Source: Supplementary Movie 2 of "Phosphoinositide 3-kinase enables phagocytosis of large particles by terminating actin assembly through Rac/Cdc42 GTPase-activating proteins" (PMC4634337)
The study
The authors present IgG-coated particles of different sizes to macrophages, which bind them through Fcγ receptors, and examine the actin cytoskeleton, Rho-family GTPases and the lipid kinase PI3K during phagocytosis.

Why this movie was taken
It is the drug-treated counterpart of a movie of cells given the same large beads without inhibitor. RAW 264.7 mouse macrophages express Lifeact-mRFP, which labels filamentous actin (shown in greyscale, brighter where there is more F-actin). They were treated with the PI3K inhibitor LY294002 (100 µM in the methods) for 10 min, then given 8.3 µm IgG-coated polystyrene beads immediately before imaging. The bead is not visible in this channel; a star marks it. Single panel, live spinning-disk confocal at 37 °C, one frame every 13.5 s; clock at lower right (min:s), ending at 08:06. The file opens with a text title card. No scale bar is visible in the frames supplied; the bead diameter gives a size reference.

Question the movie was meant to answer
With PI3K inhibited, where is F-actin found over time in a macrophage that meets a large bead, and how does the cell's shape around the bead change, if at all?

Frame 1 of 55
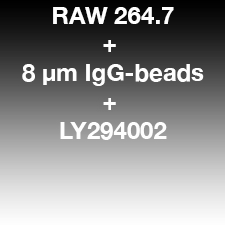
The system is a RAW 264.7 macrophage meeting an IgG-coated bead 8.3 µm across, a target approaching the size of the cell itself. Fcγ receptors bind the IgG and cluster, and Src-family kinases and Syk relay the signal to Rho-family GTPases, chiefly Rac and Cdc42, which drive Arp2/3-based actin assembly under the bead. From other work, actin normally builds a cup whose rim advances as pseudopods over the particle, while F-actin at the cup base disassembles. PI3K converts PI(4,5)P2 to PI(3,4,5)P3 in the cup membrane, and its inhibition is known to stall engulfment of large particles more than small ones, perhaps because actin at the base is not cleared or because membrane supply and contraction fail.

LY294002 blocks PI3K here, though at 100 µM it also hits other kinases, including mTOR. Lifeact-mRFP will report whether the cell can still assemble F-actin at the contact, where that actin persists, and whether the pseudopods extend around the bead.

The cell's state cannot be read yet: this frame is only a title card naming the cells, beads and inhibitor. By protocol, the macrophages have had 10 min of drug and have just received beads, so PI3K should already be inhibited before contact.

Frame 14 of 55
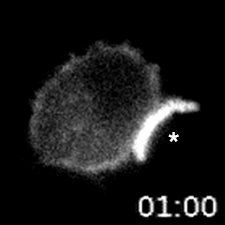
With PI3K inhibited, the macrophage still recognises the bead and assembles actin vigorously. By 1:00 on the movie clock, Lifeact marks a dense F-actin cup against the bead, far brighter than the thin cortex around the rest of the cell. Fcγ receptor signalling through Src-family kinases and Syk, and probably on to Cdc42 and Arp2/3, therefore seems to work without much PI(3,4,5)P3.

The cell has also started to deform around its target. Its surface is indented where it meets the bead, and on one side a pseudopod reaches past the cell body along the bead, while the opposite edge has barely advanced. In this plane the cup covers perhaps a third of the bead's circumference.

F-actin runs unbroken across the base, with no cleared centre. An early cup without the drug can look like this too, so a clearance defect can't be called yet. What matters is whether the base keeps its actin and the rim keeps advancing.

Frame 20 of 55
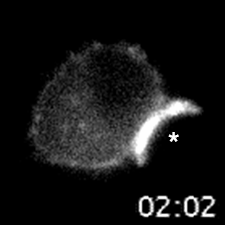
The macrophage holds on to its actin cup, but the cup is barely moving forward. Over this minute both rims creep only a fraction of a micrometre along the bead, judged against its diameter. The longer pseudopod bends inward to follow the bead's curve, and the cell surface behind it fills out, so cytoplasm and membrane are probably still feeding into it. Extension is therefore slow, not abolished.

The base keeps its dense F-actin while both tips become fainter and tapered, the reverse of the usual pattern in which actin leaves the base and concentrates at the rim. This fits a failure to switch off assembly at the base without PI(3,4,5)P3, perhaps because Rho-GTPases stay active there, which could tie up actin and Arp2/3 needed at the rim. A slight thinning now separates the base from the longer pseudopod, but it is too small and recent to call clearance, and the base signal is near saturation, which could hide partial loss.

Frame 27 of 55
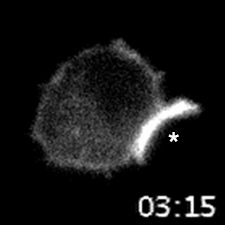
The macrophage's cup has now essentially stalled: over 73 s neither rim gains measurable ground along the bead, so the "slow, not abolished" extension I described earlier has come close to a stop. The actin at the contact is still being remodelled, though. The slight thinning between the base and the longer pseudopod has filled in, leaving one continuous dense F-actin band from the base almost to that pseudopod's tip, so it was not the start of clearance. The shorter rim stays faint.

Filament assembly at the contact therefore seems to continue, or at least to balance disassembly, without pushing the membrane forward. Persistent Cdc42 or Rac activity at the base, where GTPase-activating proteins recruited through PI(3,4,5)P3 would normally end it, is a plausible cause. So is lingering PI(4,5)P2, which inhibits cofilin: in other work clearance needs its hydrolysis by phospholipase C downstream of PI3K, and occurs even when Rac is forced on (PMC7304309). Poor membrane delivery or failed contraction could also stall the rim, and Lifeact cannot separate these. Small cortical protrusions still change shape away from the bead, so the drug has not frozen actin throughout the cell.

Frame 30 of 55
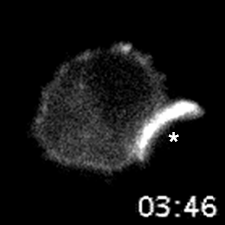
The macrophage's cup remains essentially stalled, but its actin becomes more lopsided. Over 31 s the longer pseudopod's tip moves about a third of a micrometre toward the bead side. The base of the cup shifts the same way by about 0.2 µm, and the angle of bead the cup spans does not grow, so most of this is movement of the whole cup rather than extension. The outer part of that pseudopod does become thicker and denser in F-actin, changing from a tapered to a blunt tip. The shorter rim does not advance, and the dense actin behind it fades.

Actin assembly can therefore still strengthen one rim locally with PI3K inhibited, probably through continued signalling from receptors bound to the bead. The two rims may be competing for actin and Arp2/3, though a change in the plane sampled could also dim the shorter one.

The base remains densely covered with F-actin, with no cleared centre. Local thickening is thus added to a persistent base, without disassembly there and without real progress around the bead.

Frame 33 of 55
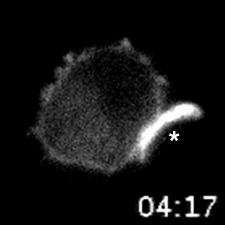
The macrophage's cup stays stalled. Over these 31 s neither rim gains ground along the bead. The longer pseudopod becomes slightly slimmer and settles a few tenths of a micrometre toward the bead, together with the base of the cup, which could be tighter adhesion or a small shift of cell and bead. The shorter rim remains faint and stationary.

The base keeps its dense F-actin, and the band there looks as broad as before. A steady band means that assembly and disassembly are balanced, or that both are slow. Receptors could be driving continued assembly at the base, but long-lived filaments would look the same, because Lifeact shows only net filament density, not turnover.

Away from the bead, the cortex becomes more uneven as several small F-actin-containing protrusions appear on the opposite side of the cell. The cell margin also bulges forward by about 0.3 µm behind the longer pseudopod's root. The macrophage can therefore still deform its surface locally with PI3K inhibited. The failure looks more specific to sustained rim advance around this large target than a general loss of actin-based protrusion.

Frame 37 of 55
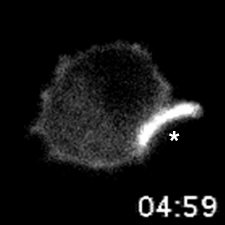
The macrophage's cup stays stalled for another 42 s, and its shorter rim now weakens. The longer pseudopod's tip holds its place on the bead, while the shorter rim's small pointed lip gradually fades and blunts into the cell edge; its F-actin falls by about a quarter, far more than the cytoplasm's general fading. That rim is probably losing filaments faster than it builds them, although a slight tilt out of the plane could look similar.

The base keeps its dense F-actin throughout, with no cleared centre almost four minutes after the cup was first seen at 1:00. In the companion movie without the drug, a cell imaged from a somewhat deeper cup visibly thins its base actin by about 1:40 on the clock and closes around the bead by about 3:00, with the base down to cytoplasmic brightness by 3:15. Persistence here is therefore not simply an early cup, and favours failed actin clearance.

The cell surface fills in a little more behind the longer pseudopod without pushing its tip forward, so cytoplasm reaching the pseudopod's root is not enough to extend it. Elsewhere, several of the small protrusions flatten or merge into broader bumps, so cortical actin is still turning over.

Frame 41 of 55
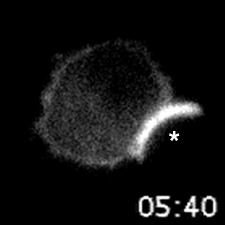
The macrophage's shorter rim regains F-actin, so its earlier fading was reversible rather than the start of that side's collapse. The fading first continues, until about 5:20. Over the next 20 s the dense band spreads roughly 0.6 µm from the base toward this rim, where a small pointed lip forms again. Because this mainly makes up ground the actin had lost, the rim ends no farther along the bead than a minute earlier, and the lip stands out partly because the cell margin beside it draws in. Receptors there probably still trigger new assembly, but Lifeact would look similar if existing filaments flowed in.

Meanwhile, the longer pseudopod's tip stays put. Its band and the base look a little dimmer, but by about as much as the cytoplasm fades, so bleaching rather than filament loss is the simpler reading and there is no sign that the other rim paid for the recovery. The base F-actin remains continuous, with no cleared centre. With PI3K inhibited, actin is thus still being lost and regained at the cup's edge without sustained advance around the bead.

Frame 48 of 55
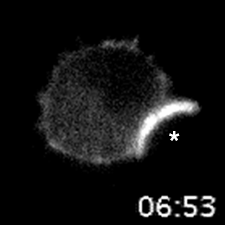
The macrophage's cup stays stalled for another 73 s, neither advancing nor clearing its actin. The longer pseudopod's tip ends a few tenths of a micrometre behind its earlier position, but the cell margin moves the same way by a similar amount, so this is mostly a small shift of cell and cup together. The shorter rim's recovery peaks near 6:00, when dense actin also spreads a little into the adjoining cell edge, and then eases back to roughly its starting level. The cell margin fills the notch beside the pointed lip, so the lip blends into the cell edge without moving farther along the bead.

Dense F-actin still runs unbroken across the base almost six minutes after the cup was first seen. The longer pseudopod keeps its actin while the shorter rim gains and loses some, so this interval gives no further support to my guess that they compete for a limited supply.

Away from the bead, a patch of cortex gains F-actin from about 6:00, raises a small pointed protrusion within 10 to 20 s and thickens until 6:53. The cell can therefore still build actin elsewhere, and a general shortage of actin looks less likely than failed disassembly at the base, failed rim extension, or both.

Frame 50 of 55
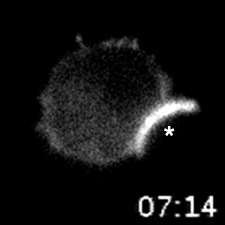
The macrophage's cup stays stalled over these 21 s, with neither rim gaining ground along the bead and F-actin still unbroken across the base. The star marking the bead steps about 0.6 µm toward the cell within one frame, while the actin contour facing the bead moves only about 0.1 µm. The step is therefore a re-placed label rather than a sudden pull on the bead. Between the base and the shorter rim, the band is marginally broader but no less intense than before once the cell's general fading is allowed for, so nothing here suggests clearance.

The cortex away from the bead is livelier. A thin, F-actin-containing spike, barely detectable at first, becomes distinct within about 10 s and reaches roughly a micrometre from the cell, either by growing or by swinging into the plane. Nearby, the small pointed protrusion from the last interval blunts. Such quick local changes alongside a static cup again suggest that the PI3K-inhibited cell retains actin dynamics but cannot turn them into engulfment.

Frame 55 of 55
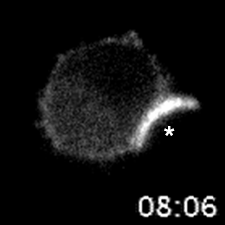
The macrophage ends the movie with its cup still stalled, about seven minutes after it was first seen. The longer pseudopod's tip gains no ground over these 52 s and becomes slightly thinner and dimmer, by more than the cytoplasm fades, so the tip is probably losing filaments. The shorter rim's lip blunts. It also moves back by about 0.3 µm, but the longer tip and the cell margin shift the same way by nearly as much, so this is mostly the cell and cup moving together rather than a rim retracting.

The base still carries dense, unbroken F-actin, and the cup covers a little under a third of the bead's circumference in this plane, no more than at the start. The PI3K-inhibited cell can therefore build and hold a cup but neither clears its base nor closes it. Failed shutdown of Rho-GTPases or persistent PI(4,5)P2 at the base are both plausible causes, and Lifeact tests neither.

Away from the bead, the thin spike fades or leaves the plane while a nearby protrusion enlarges, so cortical actin remains dynamic.

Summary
Fcγ receptors on the macrophage bind bead IgG and trigger actin assembly beneath it. In untreated cells, other work shows that the rim normally advances while actin clears from the base, a step linked to PI3K. With PI3K inhibited, this macrophage already had a dense F-actin cup and one protruding pseudopod by 1:00. Both rims crept forward by about 0.2 µm until about 2:00, then stalled. The longer pseudopod thickened by 3:46, but its small apparent advance was mostly movement of the whole cup. The shorter rim lost F-actin until about 5:20, regained it by about 6:00, then eased back. F-actin stayed unbroken across the base throughout; most of the cup's late dimming matches the fading of the cytoplasm, probably bleaching, though the longer tip dimmed more. The cortex elsewhere kept forming and losing small protrusions. Receptor signalling can thus build a cup without normal PI3K activity, but this cell did not complete engulfment during the movie. Prolonged Rho-GTPase activity at the base is a plausible cause. So is persistent PI(4,5)P2, since other work finds that clearance needs its hydrolysis downstream of PI3K and occurs even with Rac forced on (PMC7304309). Lifeact cannot test either.

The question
F-actin concentrates along the bead contact and persists across its base, with no cleared centre, from frame 14 (1:00) to frame 55 (8:06). The cell indents around the bead and extends one longer pseudopod, but the cup stays open at a little under a third of the bead's circumference. Frames 14–27 show early extension slowing to a stall; frames 27, 33, 48 and 55 show the persistent base and the lack of sustained advance. The untreated companion movie behaves very differently: from a deeper cup at 1:00, its base actin is visibly thinner by about 1:40, the cup closes around the bead by about 3:00 and the base falls to cytoplasmic brightness by 3:15. The contrast is clear, but it compares one cell with one cell, each in one plane and caught at different starting stages. Attributing it to PI3K is only partly supported: 100 µM LY294002 hits other kinases, and the bead itself is unseen.

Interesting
1. The cup stays lopsided, with one long pseudopod and one short rim. The untreated cup is also uneven at 1:00 yet closes, so asymmetry alone does not explain the stall. The rims may extend independently, or bead contact may have been off-centre. The asymmetry is clear in this plane; its cause is uncertain. Three-dimensional imaging of many cups with labelled beads would test it.

2. The shorter rim loses and regains F-actin (fading to 5:20, recovering by about 6:00) without net advance. Stalled cups may keep turning over actin, through renewed receptor signalling or filament flow. I am moderately sure of the change, which exceeds the general fading, but focus drift could contribute. Photobleaching of actin-mRFP, which marks the filaments more stably than Lifeact, combined with a Cdc42 or Rac activity sensor, would help separate these.

3. The cell surface fills in behind the longer pseudopod by about 0.6 µm, mostly between 3:46 and 5:20, yet the tip gains no lasting ground and thins by 8:06. Cytoplasm reaching the root may be insufficient if tip membrane delivery or actin assembly is limiting. The shape change is fairly clear, the explanation speculative. Tracking exocytosis and Arp2/3 at the tip, with and without isoform-selective PI3K inhibitors, would test it.

